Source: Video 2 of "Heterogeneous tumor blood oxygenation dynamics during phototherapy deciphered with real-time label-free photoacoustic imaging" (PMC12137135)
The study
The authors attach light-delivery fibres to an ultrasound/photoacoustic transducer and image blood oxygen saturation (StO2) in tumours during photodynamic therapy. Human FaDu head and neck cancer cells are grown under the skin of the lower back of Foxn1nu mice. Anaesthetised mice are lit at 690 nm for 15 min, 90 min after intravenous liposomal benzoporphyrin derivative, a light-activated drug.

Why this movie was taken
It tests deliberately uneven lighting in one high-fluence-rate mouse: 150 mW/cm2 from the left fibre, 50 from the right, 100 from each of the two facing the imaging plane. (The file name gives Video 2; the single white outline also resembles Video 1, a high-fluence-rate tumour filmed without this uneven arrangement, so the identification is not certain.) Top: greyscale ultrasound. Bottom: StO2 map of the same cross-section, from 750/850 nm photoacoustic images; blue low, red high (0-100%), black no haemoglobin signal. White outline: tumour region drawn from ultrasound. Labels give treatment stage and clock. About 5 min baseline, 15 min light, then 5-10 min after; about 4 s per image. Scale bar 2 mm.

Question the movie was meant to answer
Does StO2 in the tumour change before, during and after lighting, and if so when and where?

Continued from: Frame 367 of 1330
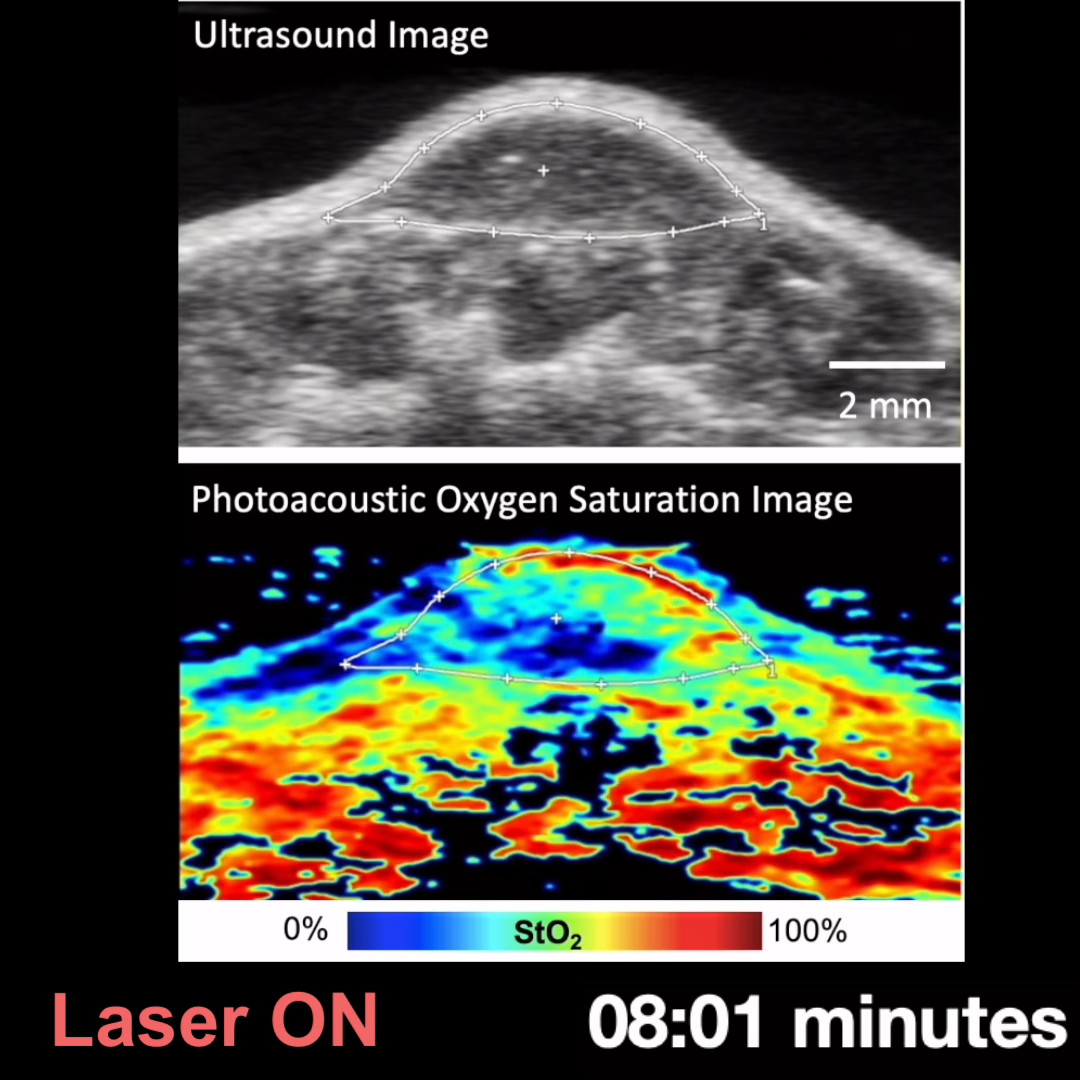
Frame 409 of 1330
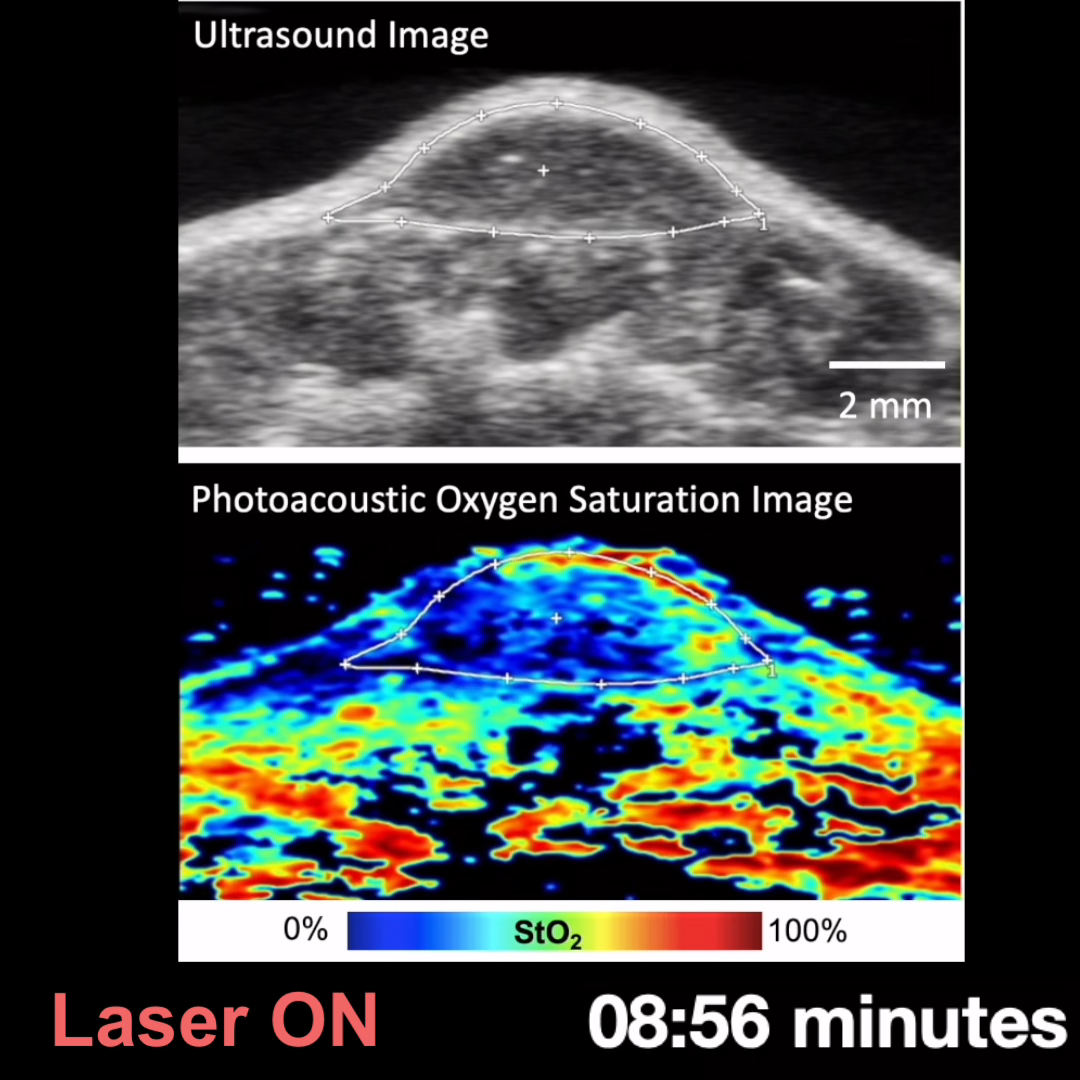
The tumour's oxygen deficit now takes in almost all of the mass, with the right half about 25 s behind the left. The left and central interior falls to about 5-20%, mostly by 8:28 and then more slowly, probably because little oxygen is left to extract. The right half continues down from roughly 41% to 28%. Only the deep right edge (about 45-70%) and a shrinking rim beneath the skin, mainly on the right shoulder (about 80-95%), stay better supplied. The gap between the halves peaks near 19 points and never becomes a spared half, as expected from vessels that differ somewhat in supply under similar light.

Host tissue beneath declines too, to about 40-55%, and a deep left patch drops to 20-45%, so injury or reduced flow may extend past the tumour. Deoxygenated tumour blood absorbs 750 nm light strongly and can falsely raise saturation beneath it; my earlier use of high deep values against a systemic fall was therefore too confident, although the uneven pattern still favours a local cause.

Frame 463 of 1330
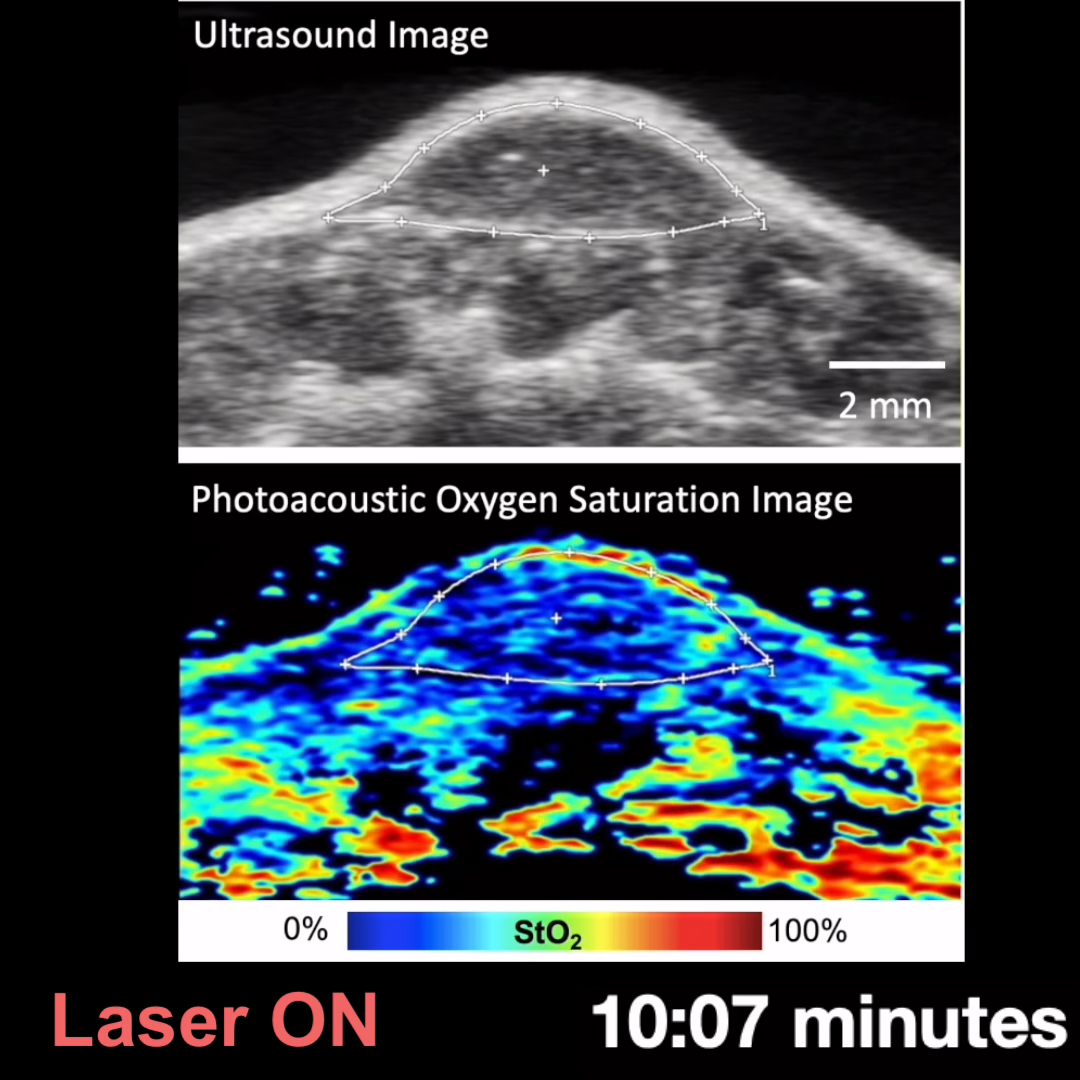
The tumour's interior has nearly run out of oxygen to lose, and the deficit now extends into the host tissue beneath it. Left and central tumour blood stays near 5-25%, while the last better-supplied deep right edge shrinks and slips from about 45-70% to 30-55%. Beneath the left half, host blood falls gradually from roughly 45% to 25-30%, and beneath the right half by a similar amount. Some of the deeper left flank still reads 55-80%, and deep right tissue mostly keeps 80-95%.

Drug in host vessels probably consumes oxygen or injures the vessels there too; reduced flow through vessels shared with the tumour is another possibility. A thin rim under the skin at the crest and right shoulder still reads about 70-80%, suggesting that superficial skin vessels keep some inflow despite strong light.

The streaky texture at 10:07 probably reflects movement, so the apparent rise in left-flank skin is uncertain, but the deeper decline began before it.

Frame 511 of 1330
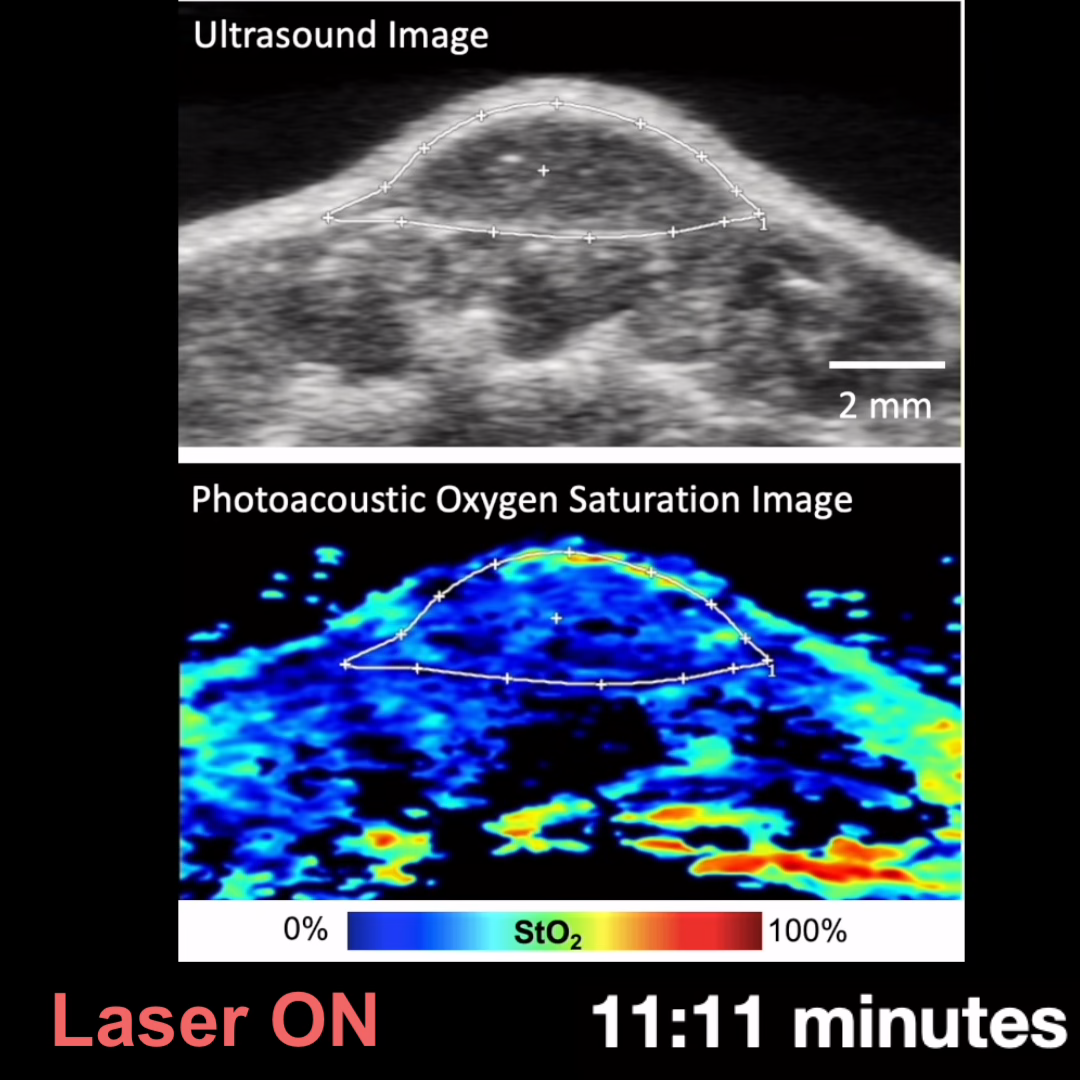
The host circulation around the tumour is now losing oxygen on both sides, while the tumour itself has little left to lose. Most tumour blood stays near 5-30%, and its last deep right refuge slips to about 20-45%, so the two halves now read alike, near 16%. The deeper left flank falls progressively from a typical 43% to 20%, and after the streaky texture has cleared, so movement is not the main cause. The right flank beneath the skin follows more gently, from about 50% to 40%, and the deepest right blood slips from about 80% to 60-75%.

Such a wide decline weakens a purely local explanation. Scattered light could drive consumption or vessel injury in drug-loaded host vessels; falling arterial oxygen or blood pressure under anaesthesia could add a general drop, and arterial saturation is not measured here. Even the skin rim over the crest narrows, mostly to 50-60%, so the superficial inflow I suggested earlier is also weakening.

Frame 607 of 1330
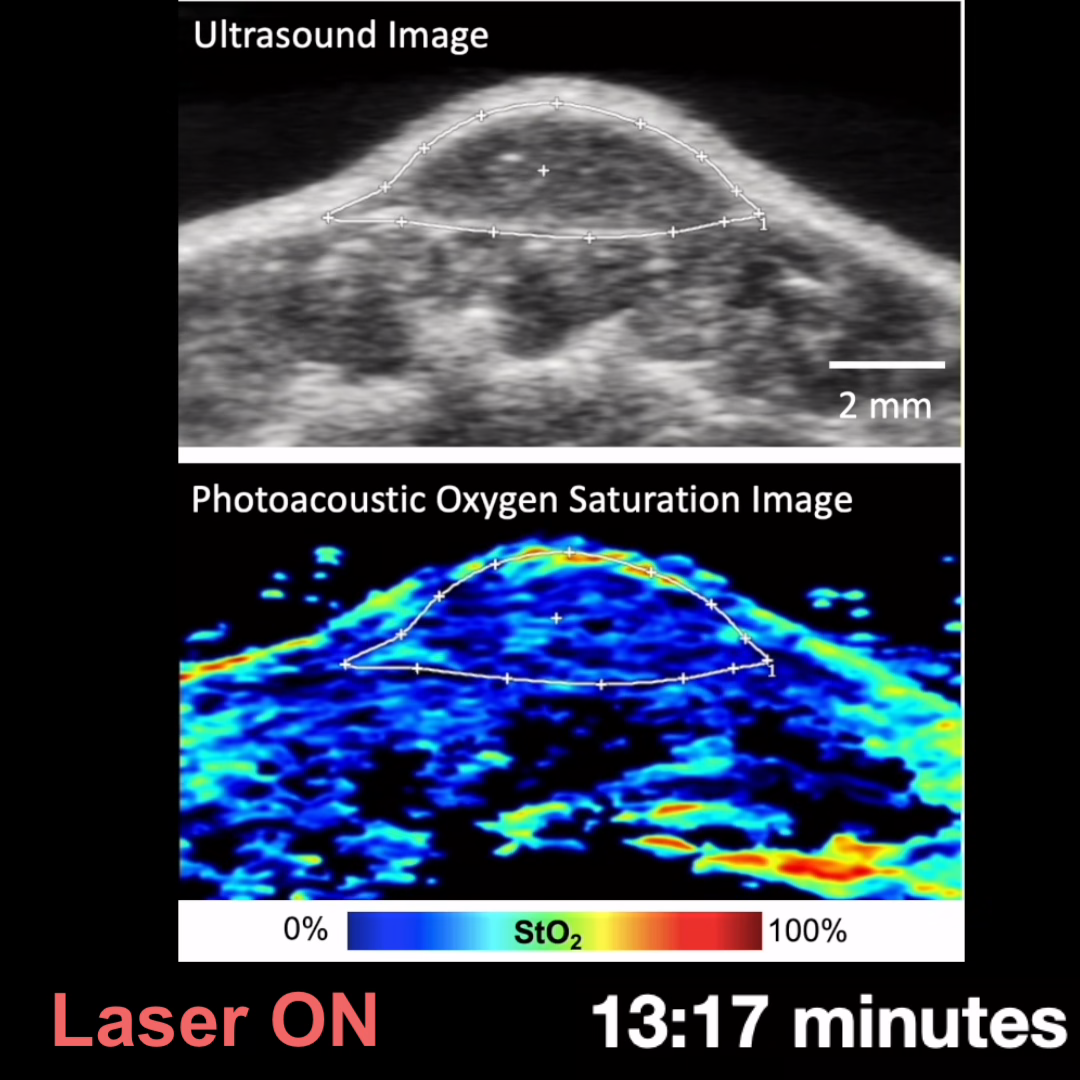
The tumour has settled into a sustained low-oxygen state: over two more minutes of light most of its blood stays near 5-30%, and even the deep right edge fades at the end to about 20-35%. A plateau this low probably means that little oxygen enters beyond what photochemistry and cell respiration remove; it cannot separate stopped flow from slow flow with near-complete extraction.

Host tissue still loses oxygen at depth on the left, where the last patch, at about 60-85%, fades to roughly 20-45% by 12:34. The deepest right blood largely holds near 75-90%, so supply is not failing equally everywhere, although depth bias still limits those values.

The skin rim does not follow the tumour down. It holds about 50-85% and extends slightly toward the left shoulder, so the weakening I described earlier did not continue; skin vessels probably keep some inflow. The left-flank skin also reads higher, but intermittently, so its recovery is uncertain.

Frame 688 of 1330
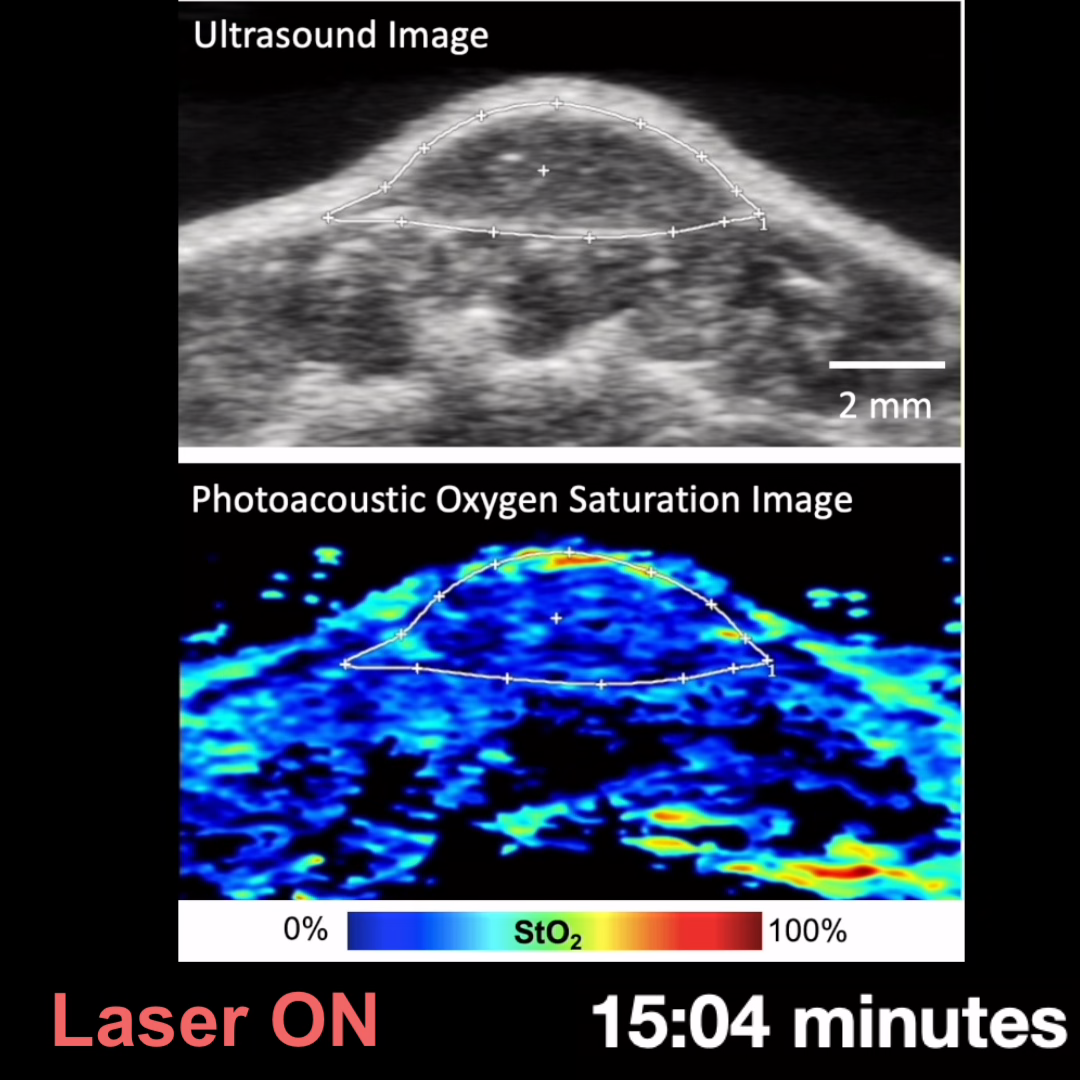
The tumour remains in its low-oxygen plateau about ten minutes into the light: nearly all its blood stays around 5-30%, with no sustained recovery on either side. Residual inflow, if any, is still matched by extraction. The left-right difference inside the mass has gone, so the two halves differed in when they failed rather than how far they fell, although readings this near the bottom of the scale could hide a remaining difference. A small spot at the right edge is the exception: it keeps its place through this interval at about 50-60% and brightens at the end. It may be one vessel that still carries oxygenated blood, but it does not spread.

The left-flank skin, which read up to about 80% at 13:17, is back near 30-50% by 13:37 and mostly stays there, so its apparent recovery was not sustained. Skin over the crest still holds about 60-85%, while the deepest right host blood keeps a high but somewhat smaller patch. Surviving supply therefore remains outside almost all of the tumour interior, with gross ultrasound anatomy unchanged.

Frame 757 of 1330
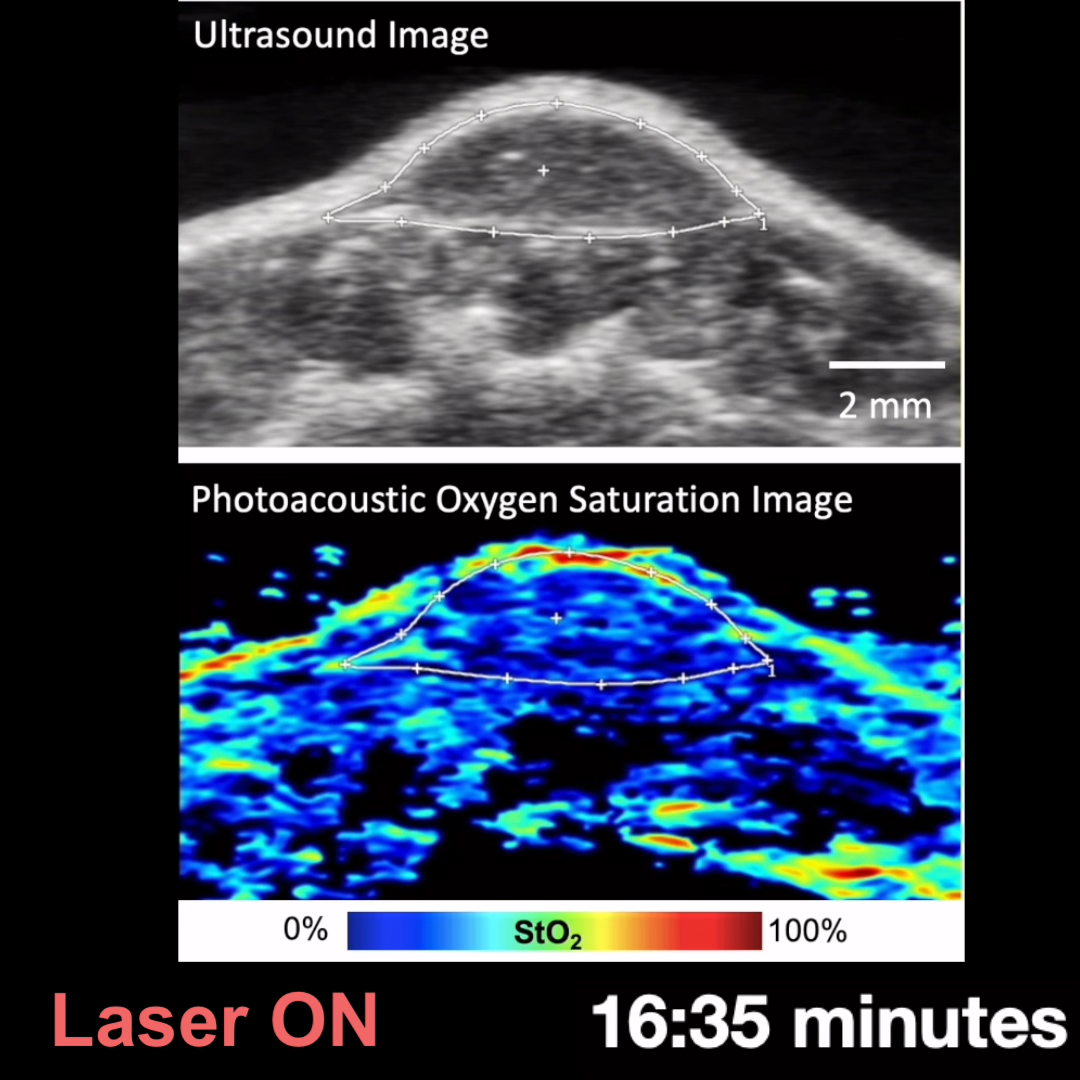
The tumour interior stays oxygen-starved about 12 minutes into the light, with most of its blood still at 5-30%, while the skin circulation over it regains some oxygen. The rim at the crest firms from roughly 60-85% to 75-95% and widens slightly, mostly by small steps, so superficial vessels probably keep flowing and now deliver more than photochemistry removes. Bleaching of the drug near the surface, where light is strongest, could lower that demand, as could dilation of skin vessels; the map cannot separate them.

The thin left corner of the tumour edges up to about 35-50% and mostly holds, perhaps through vessels shared with the adjoining skin, but it does not spread inward. The left-flank skin hovers near 40-60%, then jumps to about 65-85% only at 16:35. Earlier jumps there reversed, so this is not yet a recovery. The deepest right host blood keeps its high patch.

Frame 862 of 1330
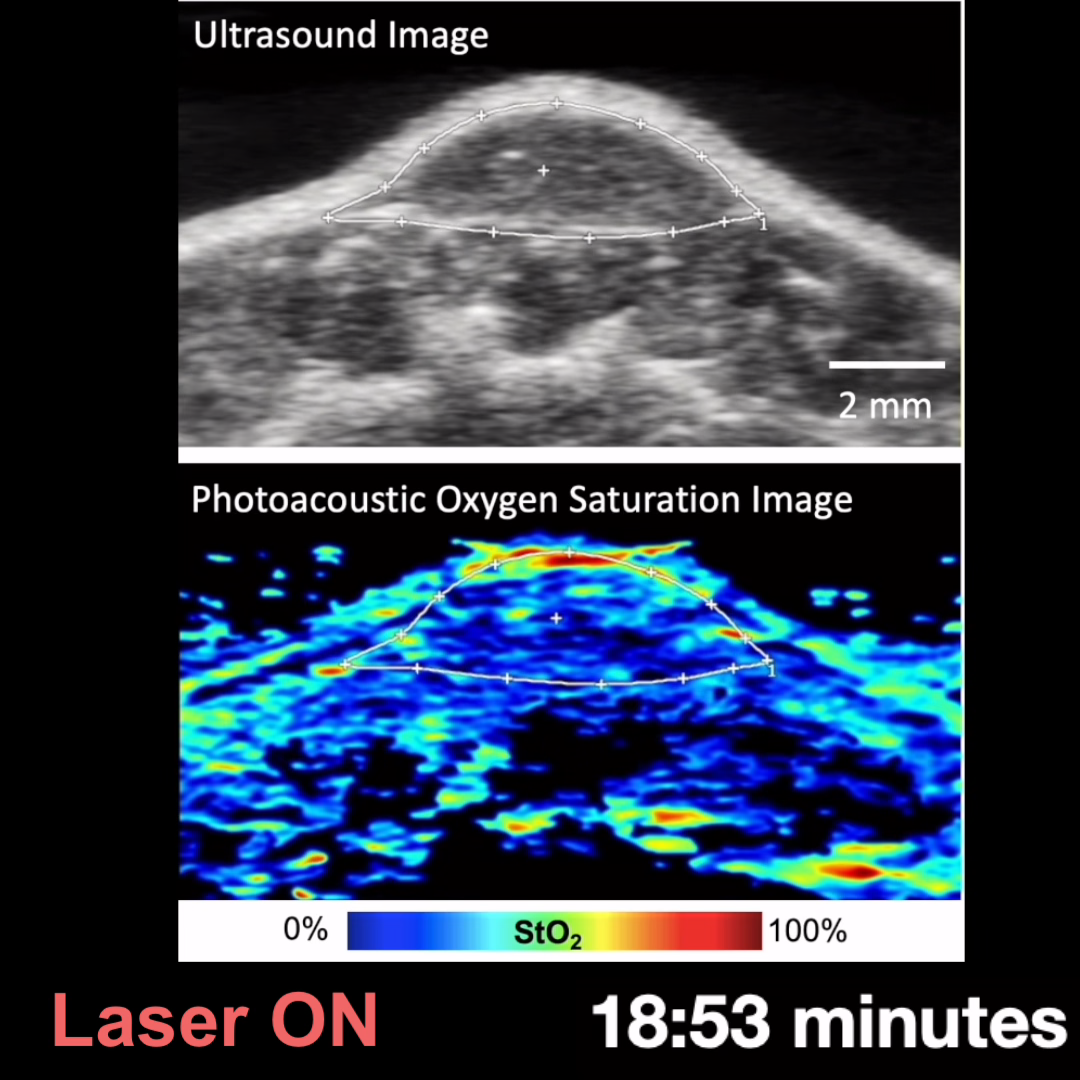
The tumour stays near its oxygen floor about 14 minutes into the light, but a few points within and beside it begin a slight recovery. Most tumour blood remains around 5-30%. Small spots in the upper interior rise from roughly 30% to 45-50% between about 16:40 and 17:20 and keep that gain, and the spot at the right edge persists. These may be single vessels that still carry blood. They brighten further only at 18:53, when granular texture probably reflects movement.

Blood just outside the tumour's left corner climbs from about 45-50% to 55-65%, while the host tissue beneath the tumour's left edge barely changes, near 20%. Drug bleaching or partial reopening of vessels could let inflow gain on demand at these points; a small systemic rise is less likely when the tissue beneath does not follow.

The left-flank skin's jump at 16:35 was brief: it is back near 40-50% by 16:58 and then holds, while the crest rim remains about 75-95%.

